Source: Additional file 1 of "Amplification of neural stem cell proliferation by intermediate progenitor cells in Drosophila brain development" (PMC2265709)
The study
The authors label single neuroblasts (neural stem cells) and all their descendants in the Drosophila larval brain by MARCM, a method that makes only one clone of cells fluorescent. They compare lineages from the dorsomedial brain with other lineages, using fixed tissue and live imaging.

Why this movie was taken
It is the live recording of one dorsomedial clone in a brain explant dissected from a third-instar larva and kept in culture. The clone carries CD8::GFP (cell membranes) and tau::GFP (microtubules, so mitotic spindles show up), both seen in one grey channel. There is a single panel. The large neuroblast is labelled NB with red arrowheads; yellow arrowheads mark other cells of the clone. The caption says each frame is a projection of confocal sections 1 µm apart. A clock in minutes is printed, 155 min in the first usable frame and 810 min in the last; the frame interval is uncertain, as caption and methods differ. No scale bar is visible.

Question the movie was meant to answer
What do the neuroblast and the smaller cells of its clone do over several hours, and if any divide, how do the sizes of the daughters compare?

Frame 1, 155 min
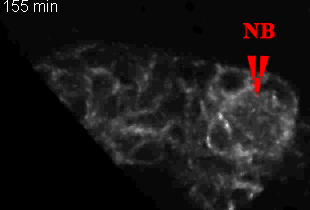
The neuroblast sits at one end of its own family: a large stem cell that renews itself and pushes smaller daughters to one side, so the clone is a rough record of its past divisions. In most larval brain lineages, other work shows that the neuroblast buds off a small ganglion mother cell, which divides once into two neurons or glia. That scheme predicts that a small cell divides once and then stops, so following one dorsomedial clone for hours tests whether its smaller cells keep to it, and whether their daughters are equal or unequal.

CD8::GFP outlines each membrane, while tau::GFP binds microtubules and should reveal spindles. Here the neuroblast is by far the largest cell, rounded and filled with grainy signal right across, with no dark area like the nuclei that exclude the reporters in the small cells pressed against it. It may therefore be in mitosis or just leaving it, with no nuclear envelope yet, or the projection may pass beside its nucleus. No bipolar spindle or furrow is visible. One small cell is sharply outlined beside the neuroblast and may be a recent daughter, though its birth was not seen. Farther away, among the many older progeny, some signal runs in branching strands, probably neurites gathering from cell bodies. No small cell shows a clear spindle, so this is the baseline for later divisions.

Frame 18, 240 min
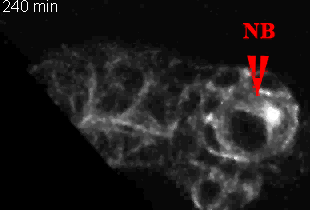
The neuroblast rebuilds a large nucleus, passes through interphase and then prepares to divide. A small dark nucleus that excludes the reporters appears in the grainy cell by 165 min and grows to about half the cell's width by 200 min. This steady growth is what a cell that has just left mitosis would show, although a shift in the imaged depth could contribute.

At 230 min an intense focus appears against the nucleus on the side away from most progeny, and by 240 min it is larger, with bright arms following the nuclear edge. This is probably the centrosome nucleating many tau-bound microtubules, as in prophase. A single dominant focus fits other work on neuroblasts, in which one centrosome stays active at the side away from the daughters and the second matures only at mitotic entry [PMC7433902]. The nucleus remains dark, and no bipolar spindle or furrow is visible.

In the small-cell group beside the neuroblast, one cell shows a bright spot at 185 min, then a rounded, grainy cell appears there at 195 min. This hints at mitosis, but no division is resolved. Strands among the older progeny now converge into a branched fibre, probably part of the neurons' axon tract.

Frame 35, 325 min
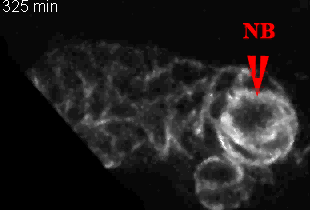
The neuroblast goes through mitosis and returns to interphase, probably dividing unequally. Its nucleus fades from 245 min and is gone by 255 min, while the strong tau::GFP focus moves to the edge away from most progeny, as expected once the nuclear envelope opens. A weaker focus on the progeny side could be the other pole, but it was there while the nucleus was intact and may lie in a small neighbour. At 270–275 min the signal falls into two parts: a broad fibrous array fills most of the cell, with fibres fanning toward the progeny, and a narrower bright plate lies on the progeny side across a darker gap. This looks like anaphase or telophase, with most of the microtubules on the side that stays neuroblast. The cell is grainy without a nucleus at 280–285 min, carries thick microtubule bundles at 290–295 min, and has a nucleus again by about 300 min that is large by 320 min.

No furrow is resolved, but the rounded cell is only slightly narrower afterwards, so any daughter must be much smaller; the progeny-side plate is its likeliest place. The outlined cells beneath the neuroblast had predecessors there before this mitosis, so they are not a clear newborn.

The grainy-to-nucleus sequence at 155–200 min looks like the end of an earlier mitosis. Nuclei re-forming near 165 and 300 min would put about 130 minutes between divisions.

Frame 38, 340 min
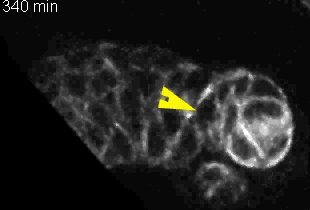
The neuroblast slips out of the imaged depth, and smaller cells packed against it come into view. The axon-like strands among the progeny and the cell group beneath the neuroblast fade together over these minutes, and cell outlines replace them, so the view is moving toward another level of the clone. The neuroblast's nucleus gives way to an even, grainy disc by 330 min, without a focus or spindle, as a view through the cytoplasm beside the nucleus would look. This therefore says nothing against the mitosis at 245–300 min, which had a strong focus, a fibrous array and a gradually growing nucleus.

A thin dark slit along the neuroblast's flank at 325 min widens into a wedge-shaped cell by 335 min, and at 340 min a straight, bright membrane separates this cell from the shrinking grainy area. Another dark compartment with its own boundary appears opposite. Both are probably neighbours wrapped around the neuroblast rather than daughters just born.

The authors now mark a small cell among the nearby progeny. Tau::GFP-bright spots lie along its border, possibly centrosomes, but no spindle is visible, so mitosis remains unproven.

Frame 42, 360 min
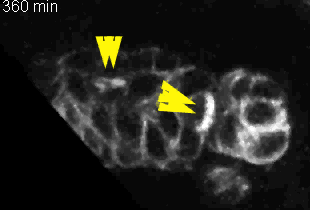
A small cell near the neuroblast enters mitosis, and a second one farther into the progeny probably does too. At 350 min the first still has a dark, nucleus-like interior. At 355 min two intense tau::GFP foci lie at opposite ends of it, probably separated centrosomes, and by 360 min one bright, slightly curved band spans the same axis, as expected when microtubules from both poles form a spindle. The distant cell forms a shorter two-part bar by 360 min, with a different orientation. This assembly within 5–10 min is much stronger evidence than the earlier grainy cells.

The clone's smaller cells therefore are not all postmitotic. One division each would still fit the ganglion mother cell scheme, so what their daughters do next is decisive. The authors double their arrowheads, but no furrow is resolved, so daughter sizes remain unknown.

Where the neuroblast lay, two cells with dark nuclei now meet along a bright band, and the last grainy patch of neuroblast cytoplasm shrinks away by about 345 min. They are probably neighbours at this level of the clone, with the neuroblast itself out of view, so its own state cannot be read here.

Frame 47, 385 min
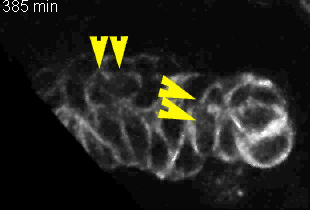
Both small cells go from spindle to apparent division within about 25 min of spindle assembly. Their tau::GFP spindles stay compact at 365 min and are longer at 370 min, the distant one most clearly, as expected when anaphase pushes the poles apart. By 375 min the cell near the neuroblast has two bright masses joined at a narrow waist, and the distant cell has two grainy patches. At 380 min each has paired bright remnants with a gap between them, probably midzone microtubules on either side of a closing furrow. By 385 min most of this signal has gone, so the spindles have been taken apart.

The two halves look similar in each cell, which favours roughly equal daughters, but the membranes between them are too faint to compare sizes firmly. A single equal division still fits a ganglion mother cell; a second division by a daughter would not.

The two dark, nucleus-like areas in the neuroblast region persist without a spindle, so they probably belong to adjacent or overlapping cells.

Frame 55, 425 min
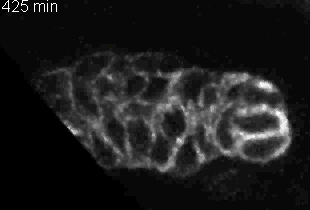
The two small cells complete division, and their daughters return to interphase. In the distant pair, a two-lobed outline at 390 min resolves by 400–405 min into adjacent compartments of similar size, each with a dark interior, as expected once a membrane separates the daughters and nuclei that exclude the reporters re-form. This strengthens the case for an equal division there. In the pair near the neuroblast, dark interiors also return by 400 min, but one profile is small and round and the other longer, so equality is less certain; squeezing between neighbours or the depth of view could explain the difference.

No daughter builds a new spindle in these 40 min, which is too short to tell a terminal division from a pause between cycles. By 425 min the pair near the neuroblast is hard to make out among its neighbours, so its daughters cannot be followed further.

At the neuroblast end, two large cells with dark nuclei persist, with a straighter membrane-like boundary between them, supporting separate cells pressed together above or beside the neuroblast. An outer cell there carries a bright tau::GFP patch at its edge through 410–425 min, perhaps an active centrosome.

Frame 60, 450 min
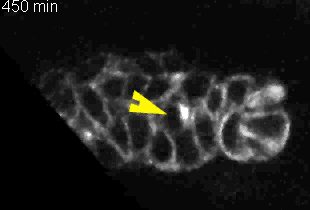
A rounded cell at the neuroblast end of the clone goes through spindle assembly. At 425 min it has a dark interior with a bright patch at its outer edge, probably an active centrosome. Its interior turns hazy at 430 min, consistent with nuclear envelope breakdown, and at 435 min two intense tau::GFP foci face each other across it. By 440–445 min parallel microtubule bundles run along that axis, then gather by 450 min into a larger outer and a smaller inner mass, perhaps anaphase. The cell is only about half as wide as the neuroblast was in mitosis, so it is probably a smaller progenitor lying beside it. Without a furrow the unequal masses do not establish unequal daughters.

The cell the authors mark keeps its dark interior while signal on its neuroblast-facing side condenses from a streak into an intense spot by 450 min. This could be an active centrosome before mitosis, or a neighbour's spindle seen end-on.

Beside the dividing cell, the lower dark area shrinks, but a shift in depth could explain that.

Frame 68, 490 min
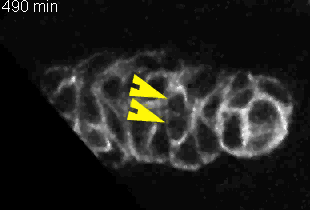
The authors' marked cell divides, and so does the cell at the neuroblast end, bringing the small-cell mitoses to four. In the marked cell the intense tau::GFP spot stays compact at 455 min, then a curved band stretches along the cell from 460 to 470 min, probably the spindle. By 475 min two grainy masses lie end to end, at 480 min two compact remnants face each other across a gap, probably midzone microtubules beside the closing furrow, and by 485–490 min two adjacent compartments of similar size have dark, nucleus-like interiors. This favours an equal division, as expected of a ganglion mother cell. The cell's own parentage was not followed, so it does not show a repeat division.

In the cell at the neuroblast end, two compact, similar tau::GFP masses lie in line at 455 min. Two small nucleated compartments flank a fading grainy patch there by 460–465 min, probably its daughters and roughly equal.

Beside them a large cell comes into view with an intact nucleus about two-thirds as wide as the neuroblast's was at 200–230 min. It may be the neuroblast cut off-centre or a large intermediate progenitor; the authors do not label it. It gains a bright patch on its progeny-facing side at 470–485 min, perhaps an activating centrosome, but the patch disperses by 490 min without a spindle.

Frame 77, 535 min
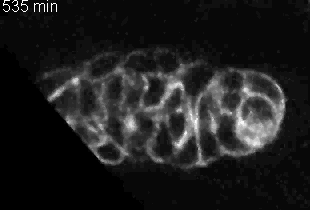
The marked daughters finish separating and settle into interphase. At 490 min only a faint trace lies between them, but from 505 to 525 min a brighter partition with a small intense spot divides two rounded compartments, each with a dark nucleus. The spot is probably the midbody, the leftover bundle of spindle microtubules at the closing furrow. From 510 to 530 min neither compartment is consistently the larger, and their areas stay within about 20% of each other, which strengthens the case for an equal division. Neither daughter builds a spindle, though 45 min is too short to call them postmitotic.

The large cell at the neuroblast end, either the neuroblast or a big progenitor beside it, keeps a clear nucleus until 525 min, with reporter signal in a crescent on its outer side. By 535 min that signal is a broad, streaky mass and the nuclear area looks hazier, perhaps microtubules gathering before mitosis. Among the progeny beyond the marked pair, a small bright patch could be another centrosome or spindle.

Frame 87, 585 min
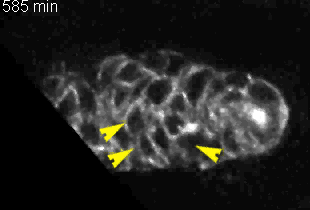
Another small progeny cell divides, so the patch beyond the earlier marked pair at 535 min was early mitosis. By 545 min two intense tau::GFP foci, probably centrosomes, flank the cell; they are joined into a short bar, the spindle, from 550 to 560 min. At 565 min the signal has parted into two round, grainy masses of similar size, as the poles separate into the future daughters. A bar narrowed at its middle at 570 min is probably the midzone bundle pinched by the furrow, and it breaks into two fading remnants at 575 min. By 580–585 min the newly marked pair has dark, nucleus-like interiors of similar size, favouring an equal division. This cell's parentage is untraced, so a repeat division is still unproven.

The large cell at the neuroblast end enters mitosis. It keeps a sharp nucleus to 560 min, so the haze at 535 min was not nuclear breakdown, while an intense focus builds at the nuclear edge facing the progeny. By 565 min the nucleus is gone, and by 570 min a compact microtubule mass sits in the middle of the grainy cell and persists to 585 min. This is probably a spindle seen near end-on, but no furrow shows, and whether this cell is the neuroblast remains open.

A third marked cell, nearer the neuroblast, stays dark with a bright patch beside it at 585 min, possibly a centrosome.

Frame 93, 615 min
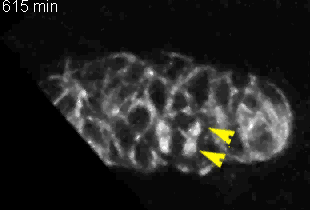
The third marked cell divides, so the patch beside it at 585 min was an early centrosome. By 590 min tau::GFP foci sit at opposite ends of its dark interior, and at 595 min a thick, curved spindle spans it. The spindle straightens and persists to 605 min, splits into two fuzzy masses at 610 min, and by 615 min two similar masses meet at a narrow waist, probably late anaphase or telophase. This suggests an equal division, but the daughter membranes are not yet clear.

Its neighbour, farther from the neuroblast, also enters mitosis: patches at 600 min become a compact bar by 610 min and a two-part bar by 615 min. Neither cell's parentage is traced, so a repeat division remains unproven.

The large cell at the neuroblast end leaves mitosis. Its microtubule mass becomes two aligned spots at 590 min, perhaps anaphase, and disperses into grain by 595 min; streaky bundles follow at 605 min and a hazy, nucleus-like area by 610–615 min. The labelled neuroblast went through the same grain, bundles and nucleus at 280–300 min. No furrow is visible, and the small dark profile on its progeny side was already there at 585 min, so neither the daughters nor the cell's identity is settled.

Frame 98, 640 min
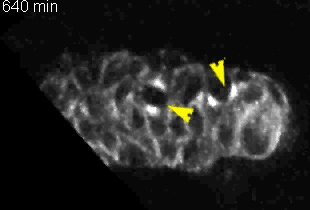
Two more small progeny cells prepare for mitosis, which suggests that proliferation is widespread among the neuroblast's smaller relatives. In the marked cell farther from the neuroblast, tau::GFP crescents flank a dark nucleus at 630 min and condense into intense opposite caps by 640 min. The nearer cell has one strong focus at 630–635 min and a second across its dark interior by 640 min. These are probably separated centrosomes in prophase: the interiors still exclude the reporters and no spindle has formed. Neither cell's parentage is traced.

The previously marked division loses its bright spindle masses by 625 min, leaving small, dark-centred compartments. This fits mitotic exit, but their boundaries are too unclear to confirm equal daughters. Its neighbour's two-part bar becomes a grainy mass, then disappears, so its outcome is unresolved.

The large cell at the neuroblast end, which may or may not be the neuroblast, regains a sharp nucleus, supporting mitotic exit. A bright oblique partition separates it from a smaller nucleated compartment, a candidate unequal daughter, though no furrow was seen and a dark profile was there earlier.

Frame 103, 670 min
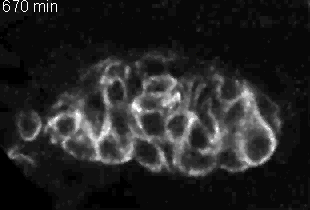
Three small progeny cells are in mitosis at once, confirming that the paired caps at 640 min belonged to cells in prophase. In the farther marked cell, tau::GFP fills the former nuclear space with a spindle by 645 min. The spindle's darker centre at 650 min probably marks the chromosomes, and it remains a compact two-part bar at 660 min, without clear pole separation. The nearer cell keeps its dark nucleus until 650 min, then forms a spindle by 655 min. This lies at a new angle by 660 min, so the spindle or the whole cell may have turned. A newly marked cell deep in the progeny also carries a short spindle.

The printed clock then skips from 660 to 670 min and the clone reappears re-framed, with cells that cannot be matched to those before. None of these three divisions can therefore be followed to its daughters.

The large cell at the neuroblast end keeps its nucleus to 660 min and shows no new spindle, consistent with interphase. A similar nucleated cell lies there at 670 min, but it cannot be assumed to be the same one, and the candidate small daughter is lost.

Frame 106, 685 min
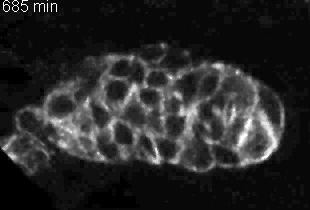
The clone as a whole looks mostly in interphase. Most of the small progeny have rounded, dark nuclei that exclude the reporters, and none carries a clear two-pole spindle like those before 670 min. After the re-framing the cell pattern still changes between some frames, probably because the imaged depth is shifting. The three mitoses seen at 645–660 min therefore cannot be matched to daughters, and the lack of spindles does not show that proliferation has stopped.

The large nucleated cell at the neuroblast end, not identified as the neuroblast, changes most. Its sharp nucleus at 670 min is hazier by 675 min, and by 680–685 min the interior is grainy with only a small dark area, while bright bands line both flanks. Microtubules reorganising before mitosis could produce this, but so could a view through the nuclear edge and obliquely seen membranes. No opposed poles or furrow appear.

Beside it, a fuzzy patch at 680 min becomes streaks by 685 min, perhaps a spindle in a small neighbour, though it is too disordered to call.

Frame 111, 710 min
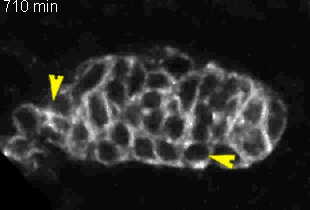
A large cell at the neuroblast end reorganises its microtubules strongly, but division is not established, nor is it shown to be the neuroblast. The bands at its flanks at 685 min give way by 695–700 min to an intense tau::GFP mass at one side, which becomes a short bar at 705 min and is largely gone by 710 min. Two compartments with dark, nucleus-like interiors then lie there, the lower one somewhat larger. This could be late mitosis with two daughters. However, a dark area persists beside the bright mass throughout, a hazy compartment already adjoined the cell at 685 min, and no opposed poles or furrow appear, so a neighbour's spindle or a change in depth remains possible.

The authors mark two small progeny cells. The one near the neuroblast keeps a dark nucleus from 690 min, with a bright patch on its outer edge by 710 min. The one deep in the progeny has bright spots along its lower border. These may be centrosomes before mitosis, but neither cell has a spindle yet.

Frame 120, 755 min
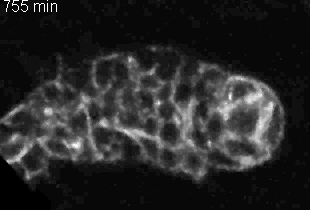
Both marked small cells enter mitosis, so the patches beside them at 710 min were probably centrosomes maturing. In the cell near the neuroblast, tau::GFP gathers into an intense focus at the outer edge by 720 min, then spans the cell as a spindle at 725–730 min. A two-part bar at 735–740 min gives way by 750 min to an inner spot and a fainter outer patch, probably late-division spindle remnants. The deeper cell starts slightly later: its focus, still compact at 725 min, becomes a two-part bar by 735 min and two similar, still-linked masses by 750 min, probably anaphase. From 735 min a third bright focus sits against a dark nucleus lower in the deep progeny, perhaps another centrosome maturing. The whole clone shifts at 755 min, so daughter sizes cannot be compared, and no parentage is traced.

At the neuroblast end, the two nucleated compartments keep a membrane-like partition through 740 min without a spindle, consistent with separate interphase cells, though not with any particular origin. At 755 min thick tau::GFP bands flank one rounded nucleus there. It is well short of the width of the neuroblast's nucleus at 200–230 min, so the cell may be a neighbour as easily as the neuroblast.

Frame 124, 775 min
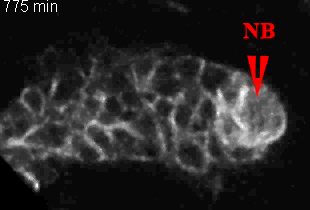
The neuroblast comes back into view, but its cell-cycle state is unclear. Through 765 min the neuroblast end is occupied by a cell with a modest, sharply bounded nucleus edged by thick tau::GFP bands. By 770 min streaks cross a hazier nuclear area, beside an intense mass toward the progeny. By 775 min the authors again label a cell as NB: a rounded, grainy disc without a dark nucleus, bordered by bright bands on its progeny-facing side. The cell pattern across the clone also changes from 770 min and fibre-like strands begin to show among the progeny, so the imaged depth is moving back to the level seen early in the recording. The grainy disc could be neuroblast cytoplasm beside the nucleus, or a neuroblast whose nuclear envelope has opened. The bands may be microtubules or membranes of adjoining cells. No opposed poles or furrow appear, so no daughter can be assigned.

Deep in the progeny, one small cell keeps a compact, intense tau::GFP focus from 755 to 765 min, perhaps a centrosome or a spindle seen end-on. The shift then hides it, leaving its outcome unknown.

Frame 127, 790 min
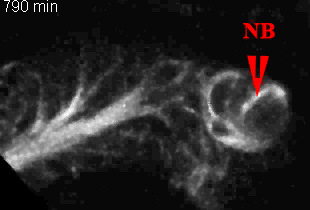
The deeper part of the clone again shows what many of the small progeny become: neurons whose fibres gather into a common tract. Thin processes converge among the progeny at 780 min, a thicker strand appears at 785 min, and by 790 min a broad bundle runs away from the neuroblast, with side branches fanning in from the cell bodies. Tau::GFP labels it strongly, as expected of microtubule-packed axons; in other work the neurons of each dorsomedial lineage bundle their axons into such a tract within the cell-body layer [PMC2801669]. Such a bundle could not grow within 15 min. Similar strands lay at the neuroblast's level early in the recording, and the cell group beneath the neuroblast reappears with the tract, so the imaged depth has returned there. The clone therefore probably holds postmitotic neurons alongside the dividing small cells.

The neuroblast now shows a smooth dark disc with a bright crescent at its edge, and no spindle or furrow. At 785 min the disc reaches almost to the cell membrane and is wider than the neuroblast's nucleus at 200–230 min. It could be a large nucleus or the open interior of a cell in early mitosis, which looked much the same at 255–265 min. Two smaller, membrane-bounded cells press against its progeny-facing side at 785 min, but their birth was not seen.

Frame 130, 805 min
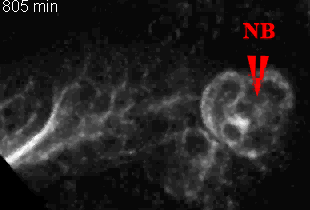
The neuroblast end reorganises its microtubules quickly, but the neuroblast's own division is still not shown. A tau::GFP crescent wraps its large, nucleus-like dark area until 795 min. At 800 min an intense oblique bar lies along that area's progeny-facing edge, then shrinks by 805 min to a compact patch beside a small, dark-centred cell. The bar could be a spindle that is later taken apart, in the neuroblast or in a neighbour pressed against it, or the crescent seen edge-on. By 805 min the marked cell is grainy with scattered dark areas, as at mitotic entry or in a view through cytoplasm. No furrow appears, and a similar small cell lay there at 790 min, so it cannot be called a newborn daughter.

The tract narrows to a thin strand with fibres curving around cell bodies, as expected if each neuron feeds its axon into the bundle. The thinning is probably a continuing shift in depth, since axons would hardly retract together this fast.

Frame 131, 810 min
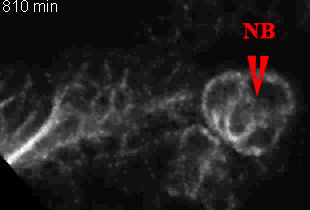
The microtubule mass at the neuroblast end is taken apart or leaves view, but the recording ends without showing a neuroblast division. The intense tau::GFP patch beside the small, dark-centred cell at 805 min is gone by 810 min. A taller, hazy compartment lies there instead, edged by a bright U-shaped band of membrane or cortical microtubules. The dark area at the marker is now broader and clearer, as if a nucleus were re-forming after mitosis. However, several dark compartments share this rounded outline and no furrow separates them, so a depth shift through tightly packed cells is equally possible.

The axon tract stays thin and strongly labelled, as expected of a stable neuronal bundle.

Overall, the clearest finding is that many small progeny divide, and the best-resolved daughters look equal. Repeated division by one small cell, which would show an amplifying progenitor rather than a ganglion mother cell, was not traced here.

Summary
The neuroblast renews itself while its smaller relatives add cells, and some progeny become neurons. CD8::GFP outlines the cells and tau::GFP reveals their microtubules. The labelled neuroblast rebuilt its nucleus from about 165 min, raised one strong microtubule focus at 230 min, lost its nucleus by 255 min, showed a broad array and a narrow progeny-side plate at 270–275 min, and had a nucleus again by about 300 min. This was very probably an unequal mitosis, though no furrow was resolved. From about 335 min the imaged depth moved away from it, and it was labelled again only from 775 min.

Meanwhile small cells divided repeatedly across the clone. Two formed spindles by 360 min and divided by 385 min; one beside the neuroblast divided at 435–465 min, another at 460–490 min, then others at 545–585 and 590–625 min. Three were in mitosis together at 655–660 min, just before the recording was re-framed, and two more divided or nearly did at 725–750 min. Spindle assembly to disassembly took roughly 20–35 min by the printed clock.

A large cell at the neuroblast end also went through mitosis (565–615 min). Its nucleus was only about two-thirds as wide as the neuroblast's, so it may be the neuroblast cut off-centre or a large progenitor. From 780 min a strongly labelled bundle, probably the neurons' axon tract, returned to view.

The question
The movie answers it partly. Many smaller cells divide, and the best-resolved daughters look equal (400–405, 510–530 and 580–585 min); one pair stayed within about 20% in area, although a projection can mislead about volume. The neuroblast very probably divides once in view; staying large implies a much smaller daughter, but that daughter's outline was never isolated.

Other work describes dorsomedial neuroblasts that bud off intermediate progenitors, each dividing four to eight times into equal-sized siblings, a new progenitor and a ganglion mother cell [PMC2958855]. So many mitoses with equal daughters fit that, but also a supply of ganglion mother cells each dividing once. I could not trace one small cell through two divisions.

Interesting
1. Small-cell mitoses sometimes coincide: two at 360 min, neighbours at 600–615 min, three around 655–660 min. Nearby sisters might share cycle timing, which would imply repeated division, but chance is possible. Confidence: low. Photoconverting single newborn daughters and tracking them in four dimensions would test it.

2. Some small cells show one strong tau::GFP focus before the second (630–640 min; 720 min before a 725–730 min spindle), as the neuroblast did at 230 min. In neuroblasts of other work, one centrosome stays active while its sibling waits until mitotic entry [PMC7433902]; cells that divide equally in size might inherit the same inequality. Confidence: low to moderate, because depth could hide a focus. Centrosome and polarity markers, such as Miranda, would show whether daughters of equal size differ in fate.

3. The neuroblast's nucleus re-formed near 165 and 300 min, suggesting about 130 min between its divisions. Continued at that pace, its nucleus would break down again near 770 min, when the labelled cell was grainy; a similar bright bar and patch at 800–805 min could then be another division. Confidence: low, because the cell was out of view for hours and the depth was shifting. A deeper stack holding the neuroblast throughout, with a histone marker, would test it.

